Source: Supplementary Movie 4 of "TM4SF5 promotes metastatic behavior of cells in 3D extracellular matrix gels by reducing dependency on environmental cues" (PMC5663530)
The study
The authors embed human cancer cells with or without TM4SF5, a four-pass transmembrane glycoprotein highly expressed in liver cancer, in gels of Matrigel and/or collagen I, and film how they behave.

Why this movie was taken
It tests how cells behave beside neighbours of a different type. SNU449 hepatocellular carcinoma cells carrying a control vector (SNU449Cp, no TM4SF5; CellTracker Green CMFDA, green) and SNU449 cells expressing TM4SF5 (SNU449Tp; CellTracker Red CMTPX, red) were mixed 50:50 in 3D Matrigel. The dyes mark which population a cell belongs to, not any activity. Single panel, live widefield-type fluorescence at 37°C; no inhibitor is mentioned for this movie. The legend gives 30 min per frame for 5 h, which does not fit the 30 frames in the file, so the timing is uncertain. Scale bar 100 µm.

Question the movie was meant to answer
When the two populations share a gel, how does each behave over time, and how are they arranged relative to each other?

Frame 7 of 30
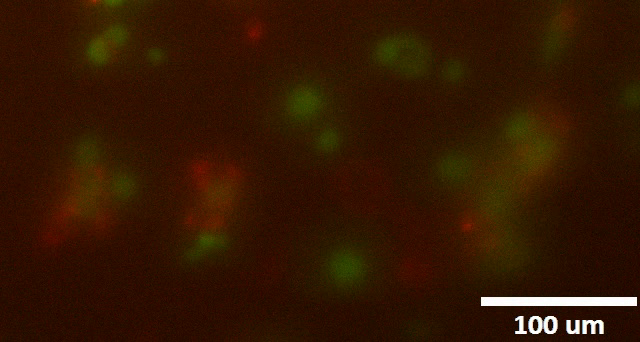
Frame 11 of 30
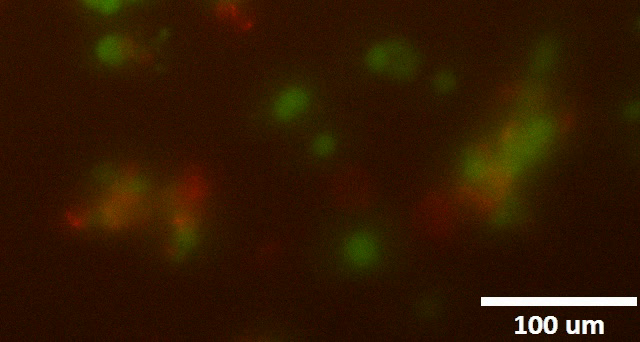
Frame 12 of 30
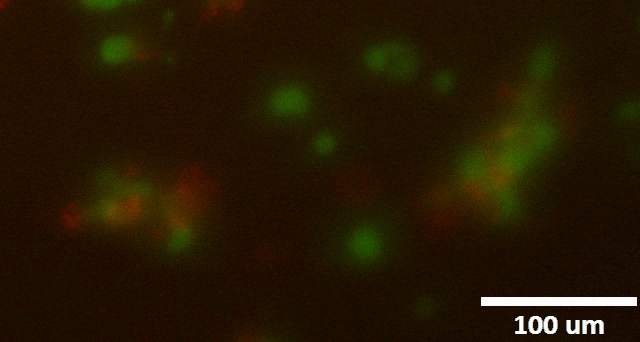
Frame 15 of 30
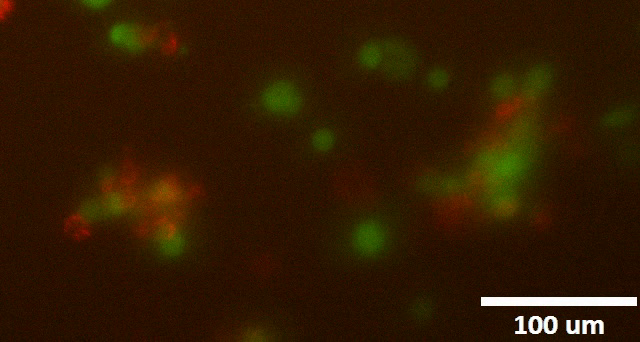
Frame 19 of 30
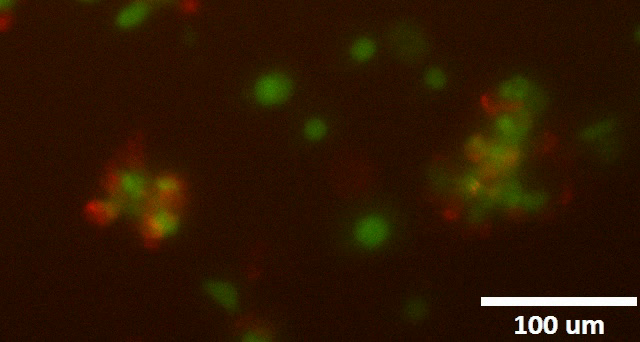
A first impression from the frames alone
Control cells travel mainly near TM4SF5-containing groups, as if recruited. Seen: control cells near mixed groups move tens of micrometres and join them (for example the control cell entering the right group by frame 7). Isolated round control cells in the middle mostly drift together. Inference: control motion may be non-autonomous, caused by pulling through contacts or matrix, or by secreted cues from TM4SF5 cells. Local density is an alternative, because the movers also have more control neighbours.

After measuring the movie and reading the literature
Invasive neighbours may gather normally still control cells
In one movie, at least four liver cancer cells lacking TM4SF5, a kind that hardly moves when cultured alone in the same gel, shifted 22 to 38 micrometres towards or into clusters containing TM4SF5-expressing cells, but whether those neighbours caused the movement was not tested.

The within-movie test of the spatial claim came out null. Among all 16 green cells trackable early, displacement was not significantly related to distance from red cells (rho -0.31, p=0.24) or green cells (rho -0.03, p=0.92). The sample is small and early focus poor, so recruitment is not refuted, but this movie does not show it by distance.

What is seen is that control cells move towards or into mixed groups. Of five chosen beside groups, four moved 22-38 um after drift correction and one moved 4 um. The clearest is a round control cell at bottom left. It holds still until a red extension reaches it at about frame 5, then stretches and goes into the group. It is the only one of the four with resolved contact before movement. Two approached without visible contact, one of them elongated.

Isolated cells do not merely drift together. One of six moved 35 um without joining anything, and four of six moved more than 15 um over their tracks.

The better argument for non-autonomy comes from the paper's single-population movies. Control cells alone, at equal or higher density, move more than 15 um in 1% of tracks by 5 h and 9% by 20 h; TM4SF5 cells do so in 64% and 95%. Control cells with four to six neighbours move a median of only 4.4 um in 5 h, so the first reader's density alternative is small. However, isolated controls in the mixture also exceed the control-only range. Either the mixed gel is disturbed throughout, or this preparation or tracking is noisier. Control cells are also able to move in other conditions, such as the movies matched to ROCK inhibition and to collagen with EGF.

I commit, at about 55%, to gathering that is partly caused by TM4SF5 neighbours through contact and matrix pulling. The mechanism is inferred from one event and the paper's beads, which move more around TM4SF5 cells and parallel to migration. Secreted cues remain open: TGFb1 makes control cells gather slightly.

The paper reports TM4SF5 cells outside mixed clusters and suggests fibroblasts may alter matrix so that TM4SF5-negative cells cluster; it does not track control cells in the mixture. The nearest paper opened reports, citing earlier work, that 10% tumorigenic cells make 90% non-tumorigenic cells coalesce in Matrigel. What is left as new is the TM4SF5 pair within one line and the short time scale. Labelled control cells with beads at matched density, with and without TM4SF5 neighbours, would decide it.

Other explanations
1) Local control-cell density or control-control adhesion alone: 10%. For: movers have green neighbours; neighbour number has a small effect in s002 (2.9 um with 0-1 neighbours, 4.4 um with 4-6, at 5 h). Against: absolute moves stay tiny; no relation to nearest green in the mixture, p=0.92.
2) Secreted cue or matrix proteolysis triggers active control-cell migration, which is also non-autonomous: 15%. For: N9 elongated on approach and N5 without resolved contact; controls are mobilised in s004 and s007; TGFb1 makes controls gather slightly. Against: isolated round cells persist; TNFa, FGF, HGF, PDGF, PMA and IL6 do not induce foci.
3) Projection, focus, imperfect drift reference or identity swaps: 10%. For: early shift, defocus, merged groups, 4 of 6 isolated cells >15 um. Against: N1 and N9 followed frame by frame.
4) Control cells are simply more motile in this gel or dye batch: 10%. For: isoC and the other isolated cells. Against: several controls remain round and stay out of groups for 30 frames. No movie can exclude it.

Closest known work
Nearest: PMC5338862 (opened), which cites its ref 18 (not opened): adding 10% tumorigenic breast cells to 90% non-tumorigenic cells in 3D Matrigel makes the latter coalesce; multicellular cables contract and pull aggregates together. Same: an active population gathers an otherwise static one in Matrigel. Left as new: one cell line differing in TM4SF5, single cells, hours instead of about 100 h or more.
PMC4366230 (opened): MCF-10A aggregates stay in place; facilitator and probe cells contact and pull aggregates in tumorigenic lines. Same mechanics, single populations.
PMC6590889 (opened; abstract): activated fibroblasts speed cancer-cell coalescence more than fourfold, including by direct contact. Helper cell differs, and the recruited cells already coalesce alone.
PMC5437311 (abstract only): leader/follower invasion with VEGF-based signalling; outward invasion, not gathering.
PMC11118126 (abstract only): traction-based distant communication on Matrigel/collagen; one cell type.
PMC5663530 (source, opened): sorting and bead movement, not recruitment.

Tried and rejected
Phase correlation for drift catches only the early shift; the isolated-cell median was used instead, though isolated cells also move independently. Automatic blob linking lost cells inside groups and was replaced by seeded centroids. The unselected distance-displacement test was null for red and green. Splitting cells by whether they later joined a group gives a larger contrast (about 8-29 vs 2-8 um), but it uses the outcome and includes possible swaps, so it is not counted as evidence. Isolated-cell directions do not converge on one group, so a simple field-wide pull is not supported. s007 tracking lost many cells (61 of 183 left at the end) and s003 lost 45 of 221; s007 is used only qualitatively.

